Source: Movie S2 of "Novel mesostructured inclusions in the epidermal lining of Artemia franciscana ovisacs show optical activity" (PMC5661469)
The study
The authors use light and electron microscopy to examine the epidermal lining of the ovisac, the sac in which the female's eggs develop. Adults were reared in the laboratory from dried cysts in artificial seawater and fed algae.

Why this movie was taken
It is one of three live recordings of females at different reproductive stages. This female's ovisac contains the first couple of eggs. The copulating male was separated from her so that the ovisac could be seen without obstruction. She was filmed as a single view with a Nikon J1 camera on a Nikon SMZ25 stereomicroscope; the methods give incident-oblique or transmitted light for the movies, without saying which was used here. No stain or fluorescent marker is described, so colours are not reporters. Strain, frame interval, real duration and scale are not stated; about half of the file's frames are duplicates.

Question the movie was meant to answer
What do the ovisac, its contents and its surface look like in a live female at this reproductive stage?

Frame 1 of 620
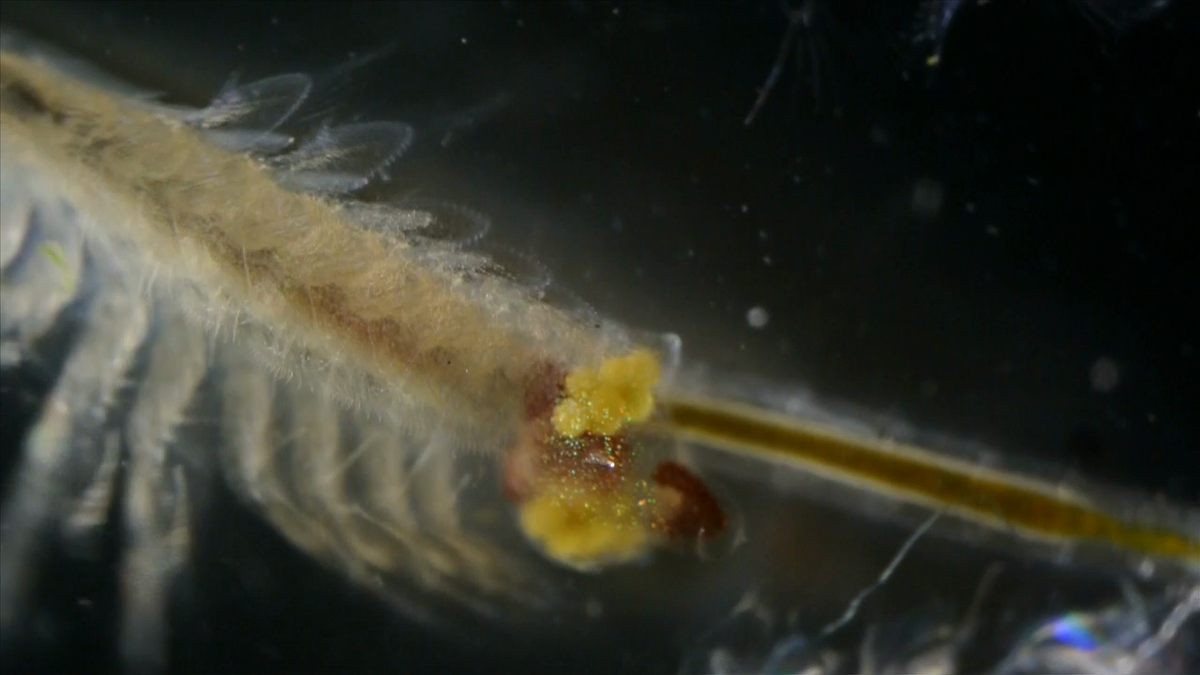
The ovisac is the female's brood pouch, hung beneath the genital segments between the limb-bearing thorax and the slender abdomen, where a brown, food-filled gut runs tailward. In *Artemia*, oocytes mature in paired ovaries, pass through the oviducts into lateral pouches and then enter the central uterus, where cyst-destined embryos receive a shell (PMC3108945); other broods develop into nauplii. Muscles of the ovisac can shift the contents, while its epidermis lies under a thin, transparent cuticle. The recording asks how the wall and contents look in a live female at the onset of filling.

This ovisac is sparsely filled and clear enough to show its organs. The two lobed yellow masses are probably oocytes packed in the two lateral pouches, since they are paired and made of rounded units, though gland lobules could look similar. The red-brown masses between and behind them are probably shell gland, which forms several clusters of secretory cells (PMC3108945) and secretes hematin (PMC9009394). The first eggs said to be in the ovisac cannot be told apart from these tissues.

Discrete multicoloured glints lie across both yellow and dark tissue, which suggests small reflective structures in the overlying lining rather than pigment in the contents. Without stain, their varied hues could arise from interference or diffraction, but surface reflection remains possible. One frame cannot show whether the ovisac is contracting.

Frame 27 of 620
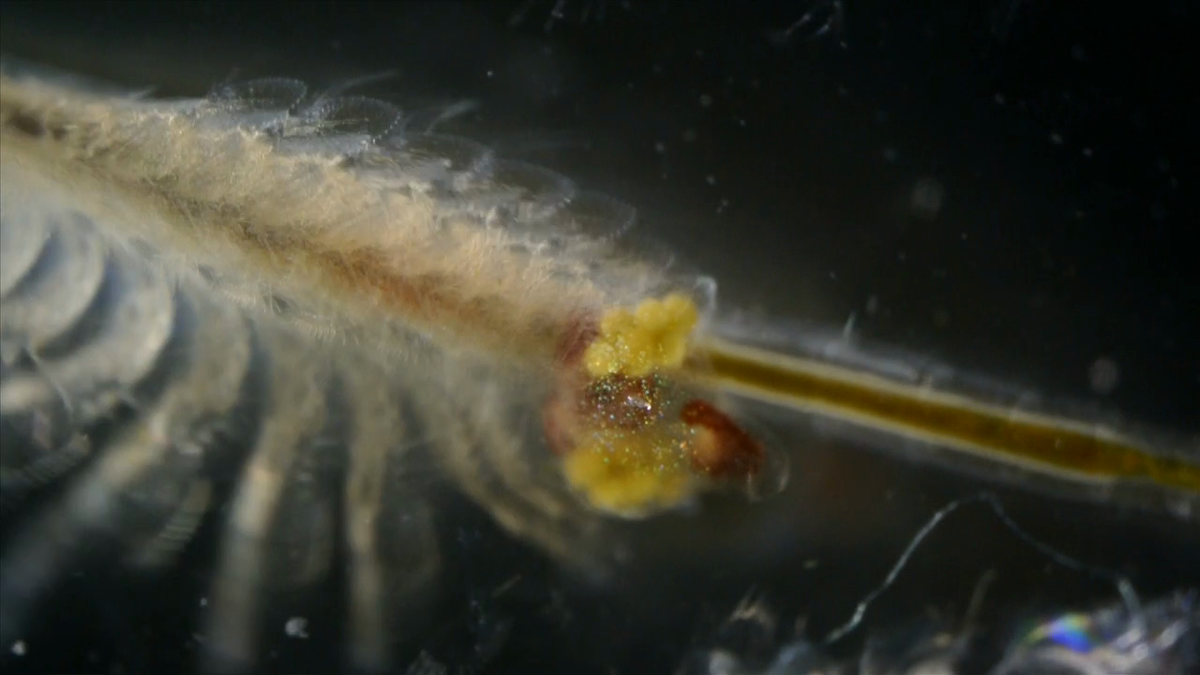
The female's thoracic limbs are beating rhythmically while the ovisac stays nearly inactive. Neighbouring limbs are at different phases, some extended and others folded or swept toward the ovisac, and similar arrangements recur about every seven frames, as expected of a metachronal stroke. In *Artemia*, this muscle-driven beat powers swimming, draws algae toward the food groove and renews water over the limbs' gas-exchange surfaces. The abdomen also swings one way and then back, probably as her trunk muscles flex.

The paired yellow masses move with the trunk and keep their form, so no egg transfer is evident. The tailward red-brown lobe now shows more of a paler orange interior; weak ovisac contraction could do this, but so could slight rotation.

The lobe keeps one compact outline beside the yellow tissue, as a gland cluster would, and no loose egg rolls about in the pouch. The glints persist over both tissues and hardly change in number while the abdomen swings through about 20 degrees, still consistent with structures in the lining.

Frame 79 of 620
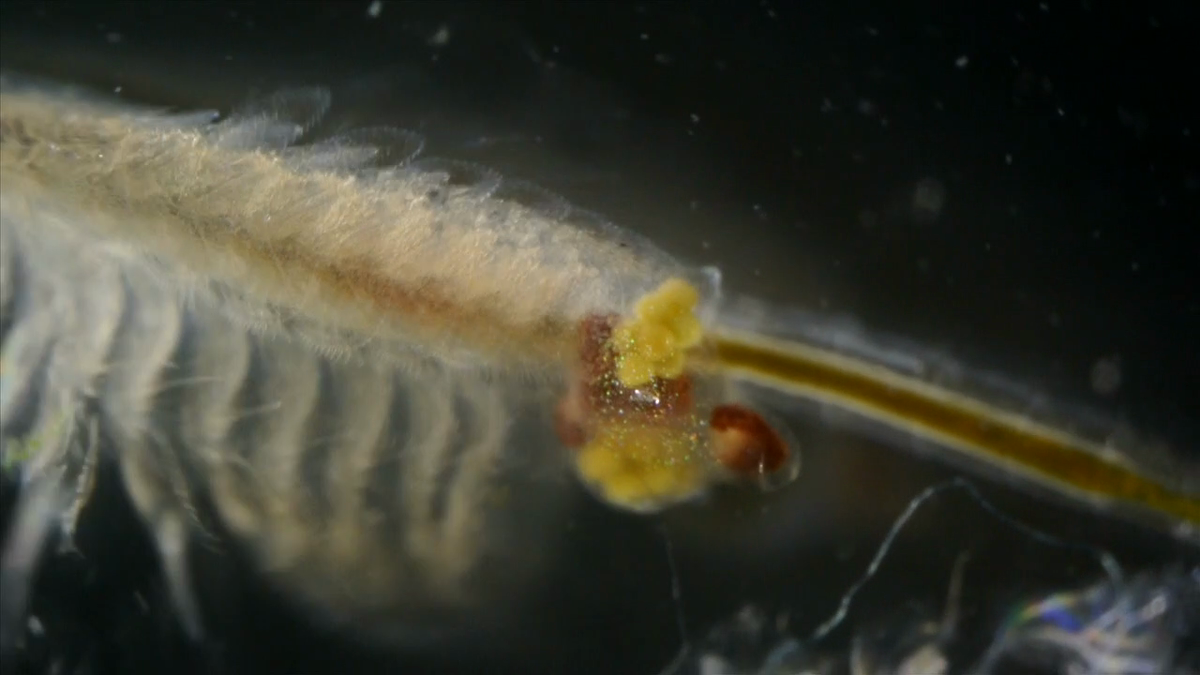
The ovisac makes its first clear muscular movement. The tailward red-brown lobe, compact at first, lengthens headward until its end meets the central red-brown tissue, holds there for about one limb stroke, then shortens and rounds up, leaving a clear gap. As it shortens, the yellow mass nearer the gut narrows and lengthens, exposing more red-brown tissue beside it; the other yellow mass changes little. The abdomen stands about as low before the lobe lengthens as after it has shortened, so posture does not explain the cycle well and contraction of the pouch wall is the likelier cause, with slight roll still possible. In *Artemia*, ovisac muscles move and mix the contents, but no egg can be followed between compartments here.

The limbs beat through about seven stroke cycles meanwhile, so the lobe moves far more slowly than they do. The outstretched limbs appear progressively farther headward, the tail-to-head metachronal wave typical of *Artemia*, and their posture recurs many times without the ovisac change.

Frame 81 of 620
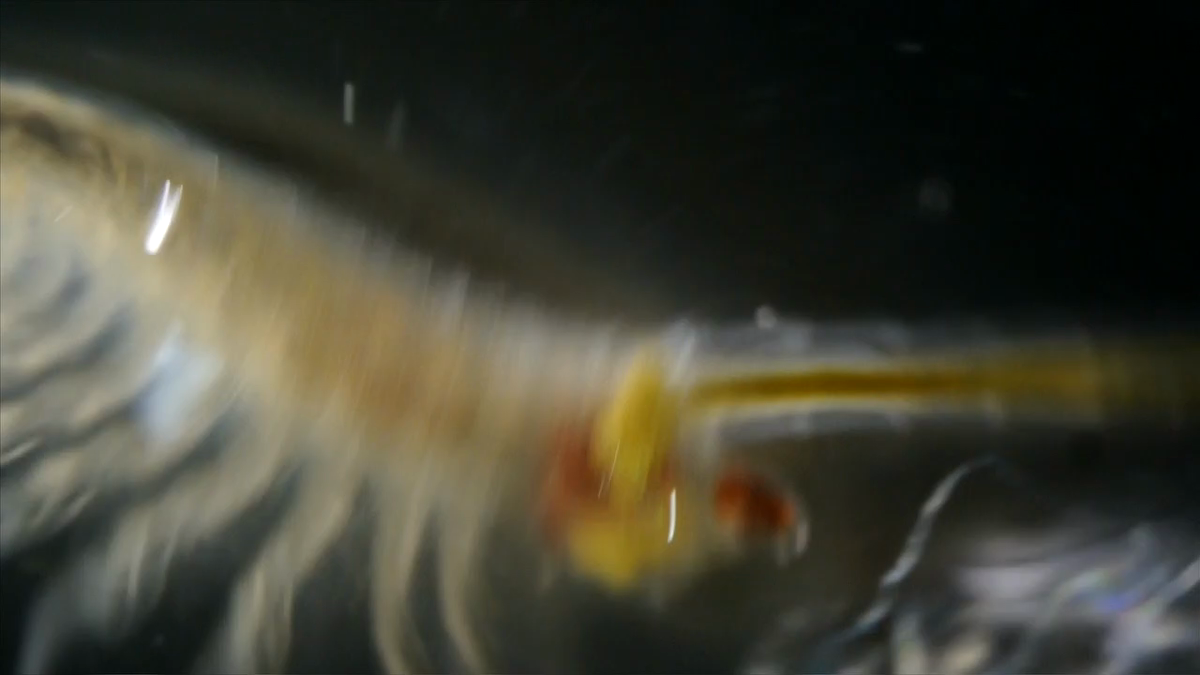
The female makes a sudden whole-body jerk, much faster than the earlier abdominal swings. The thorax tilts down toward the genital segments while the abdomen swings up to nearly level, so the trunk, almost straight before, is now bent with its hollow on the dorsal side. Contraction of dorsal longitudinal trunk muscles would produce this, probably as she struggles or tries to swim free; no trigger is visible. The thoracic limbs are spread in a new arrangement, but motion blur prevents stroke phase from being read.

The ovisac is carried along with the genital segments. The yellow mass nearer the gut looks narrower, yet roll and blur could explain that, and the tailward red-brown lobe stays separate across the same gap. No egg transfer or fresh ovisac contraction is evident. The lobe had already shortened while the trunk was quiet, so that change was not a by-product of the jerk, though the two follow closely and may belong to one bout of activity. Most lining glints are smeared out by the motion, so their loss is not biological.

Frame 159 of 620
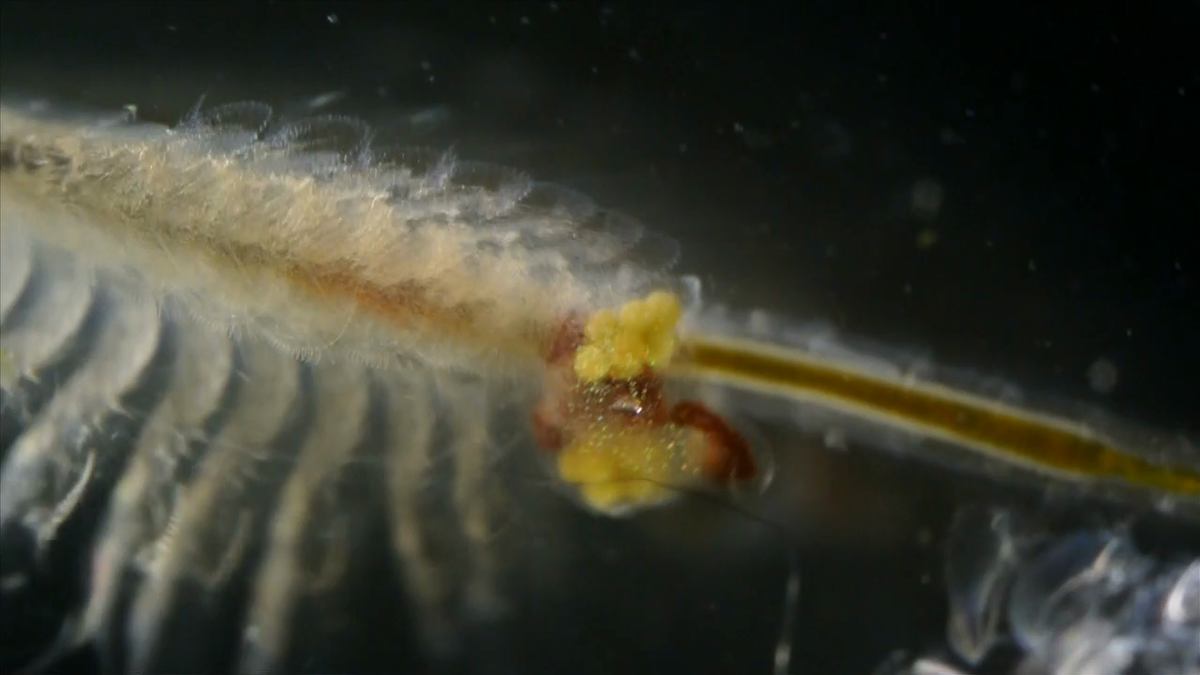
The female recovers, then jerks a second time. She straightens with her limbs first trailing together toward the ovisac, and the graded beat returns within a few frames. Her abdomen stays low, rises gradually to about 15 degrees above level, then snaps further up at frame 153 as the trunk folds into a deep V with its hollow dorsal, limbs bunched on the ovisac side. Within a few frames she has straightened, the limbs again trail as a group, and the abdomen hangs low.

The tailward red-brown lobe moves on its own schedule. It stays a compact hook, clear of the central tissue, while the abdomen rises and holds. By frame 147 it has lengthened until its headward end meets the central red-brown tissue, and it keeps that contact through the jerk and after the abdomen has fallen. The same lobe shape thus spans the highest and lowest abdominal positions, which points to muscle of the pouch wall and not to passive bending.

No egg transfer is visible. The yellow masses keep their rounded units. The lining glints vanish and return with focus, so their number here says little about posture. Bristled limb parts project on both sides of the trunk in this oblique view.

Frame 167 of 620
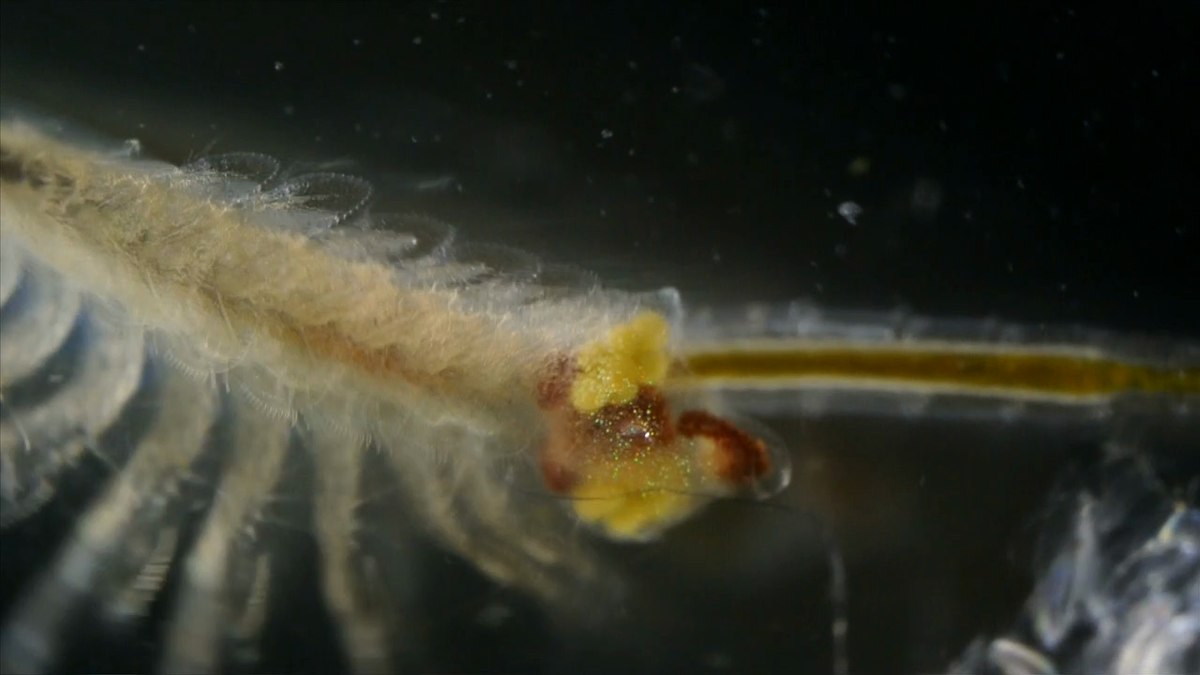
The female straightens her abdomen back to level, probably by contracting trunk muscles on the side away from the ovisac, while the thorax tilts more steeply and the bend between them deepens. The tailward red-brown lobe keeps its lengthened form throughout, its headward end still against the central tissue, so a swing of more than 15 degrees does not undo the stretch. This adds to the case that the pouch's own muscles set the lobe's shape. The yellow mass nearer the gut becomes somewhat more angular, which bending or roll could produce. No egg transfer is visible.

The lobe's paler orange interior faces a gap beside the yellow tissue, and the whole lobe lies inside a clear, rounded end of the pouch, so transparent wall and probably fluid surround it. The glints become more numerous over the central red-brown tissue and neighbouring yellow mass, mainly because the image sharpens; they stay on the same region, again fitting structures in the lining.

The limbs complete about one stroke: a group sweeps toward the ovisac, then folds and recovers, without matching changes in the pouch.

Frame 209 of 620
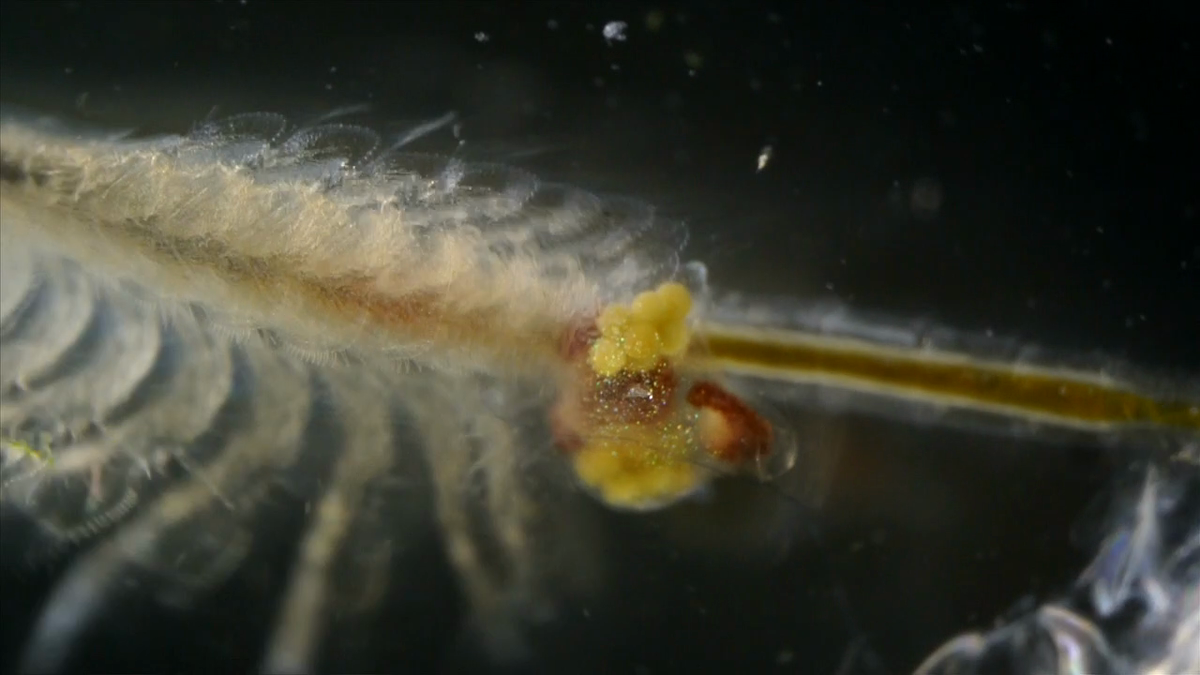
The ovisac muscles probably shorten the tailward red-brown lobe again. The lobe draws back from the central tissue soon after the abdomen levels, leaving a gap, and then stays a single compact hook. Meanwhile the abdomen rocks up and down by several degrees about level and finally drops while the thorax tilts less steeply, so the bend between them partly relaxes. The hook ignores these swings, which again separates its shape from posture. No egg transfer is visible.

The yellow mass nearer the gut shows smooth, rounded units of similar size. That strengthens the case for oocytes waiting in a lateral pouch, with the red-brown tissue more likely shell gland, though gland lobules remain possible.

The limbs cycle between extended and folded postures, displaying bristle combs that, in *Artemia*, retain food. A green fragment, perhaps algal, lodges among the forward limbs, but no feeding on it is seen.

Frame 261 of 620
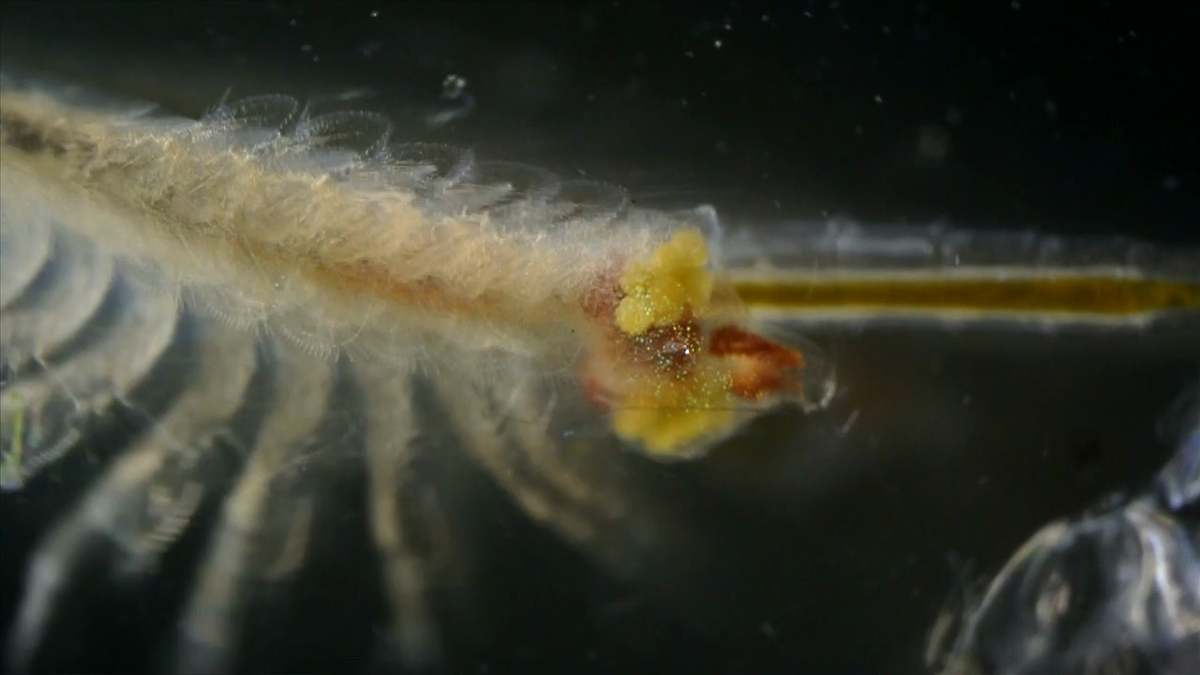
The tailward end of the ovisac is probably being reshaped by its own muscle. The abdomen rises above level, drops well below it, then returns to level, and the red-brown lobe remains a single hook with a paler interior through both the rise and the drop. From about frame 251, as the abdomen comes back up, the lobe's tailward end divides into two prongs directed toward the pouch tip, its paler interior narrows, and the clear wall around it tapers. Earlier, an equally raised abdomen left the lobe a single hook, and the yellow masses change much less than the lobe. Bending or limb beat alone therefore explains this poorly; slight local roll remains possible.

In *Artemia* the ovisac opens at its tailward end, but no opening, egg transfer or release is visible here. The glints persist over the yellow and central brown tissue as the lobe changes, consistent with structures in the overlying lining.

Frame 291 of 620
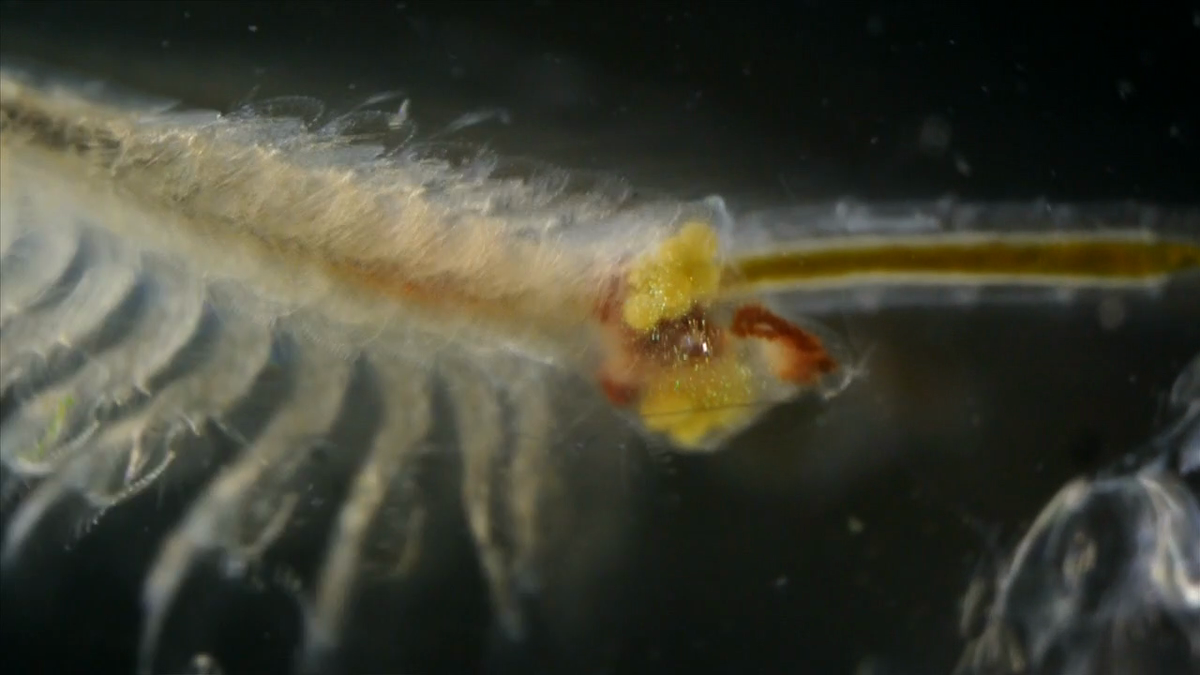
The tailward red-brown lobe goes from two prongs back to one long hook, so the forked shape was a brief, reversible deformation and not a step toward release. The prongs last through several limb strokes, then merge as the lobe lengthens at both ends: its headward end meets the central red-brown tissue and its tailward end reaches almost to the tapered tip of the pouch, with the paler interior exposed. This long form holds while the abdomen dips below level and rises again and the limbs keep cycling. It repeats the lengthening of frames 63–71 and 147–167, so the pouch wall appears to run through a recurring contraction cycle, although a small roll could still contribute. Finally the thorax tilts steeply and the abdomen rises with a curve. No egg is seen to move or leave.

The green fragment swings back and forth with one forward limb and stays caught near its bristle comb. It is therefore trapped on that limb, and is not visibly passed toward the mouth.

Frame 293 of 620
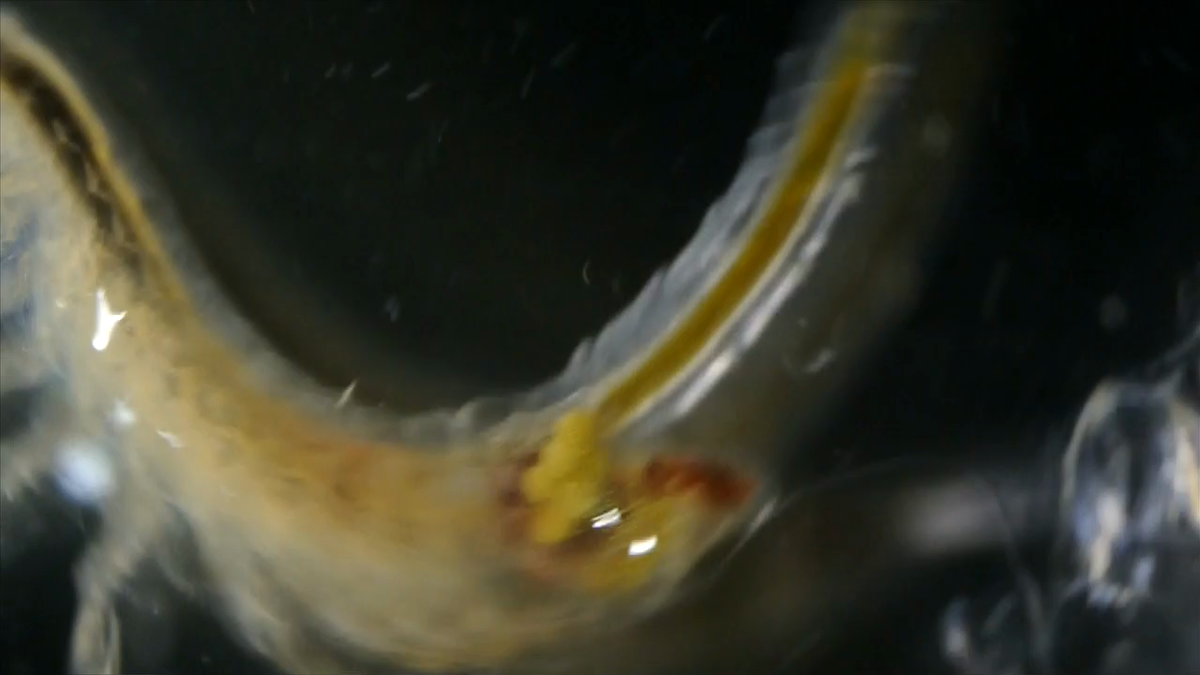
The female snaps into her strongest jerk so far, far deeper than those at frames 81 and 153: within one or two frames the nearly straight trunk becomes a deep U, with thorax and abdomen both swung up away from the ovisac. She also rolls into near-profile, since limb parts no longer project on both sides and the limbs lie bunched on the ovisac side, which makes plain that the hollow is dorsal. Dorsal longitudinal muscles probably contract together along the trunk, and the thin cuticle buckles into folds on the inside of the abdominal curve. Escape or struggle is likely, though no trigger is visible.

The pouch is carried along. The tailward red-brown lobe looks like a straighter band beside the yellow tissue, and the yellow mass nearer the gut is narrower. The lobe was already long before the jerk, and roll could account for the rest. No egg transfer or release is seen. Broad white reflections replace the fine coloured glints, probably from the smooth cuticle, while blur hides the lining.

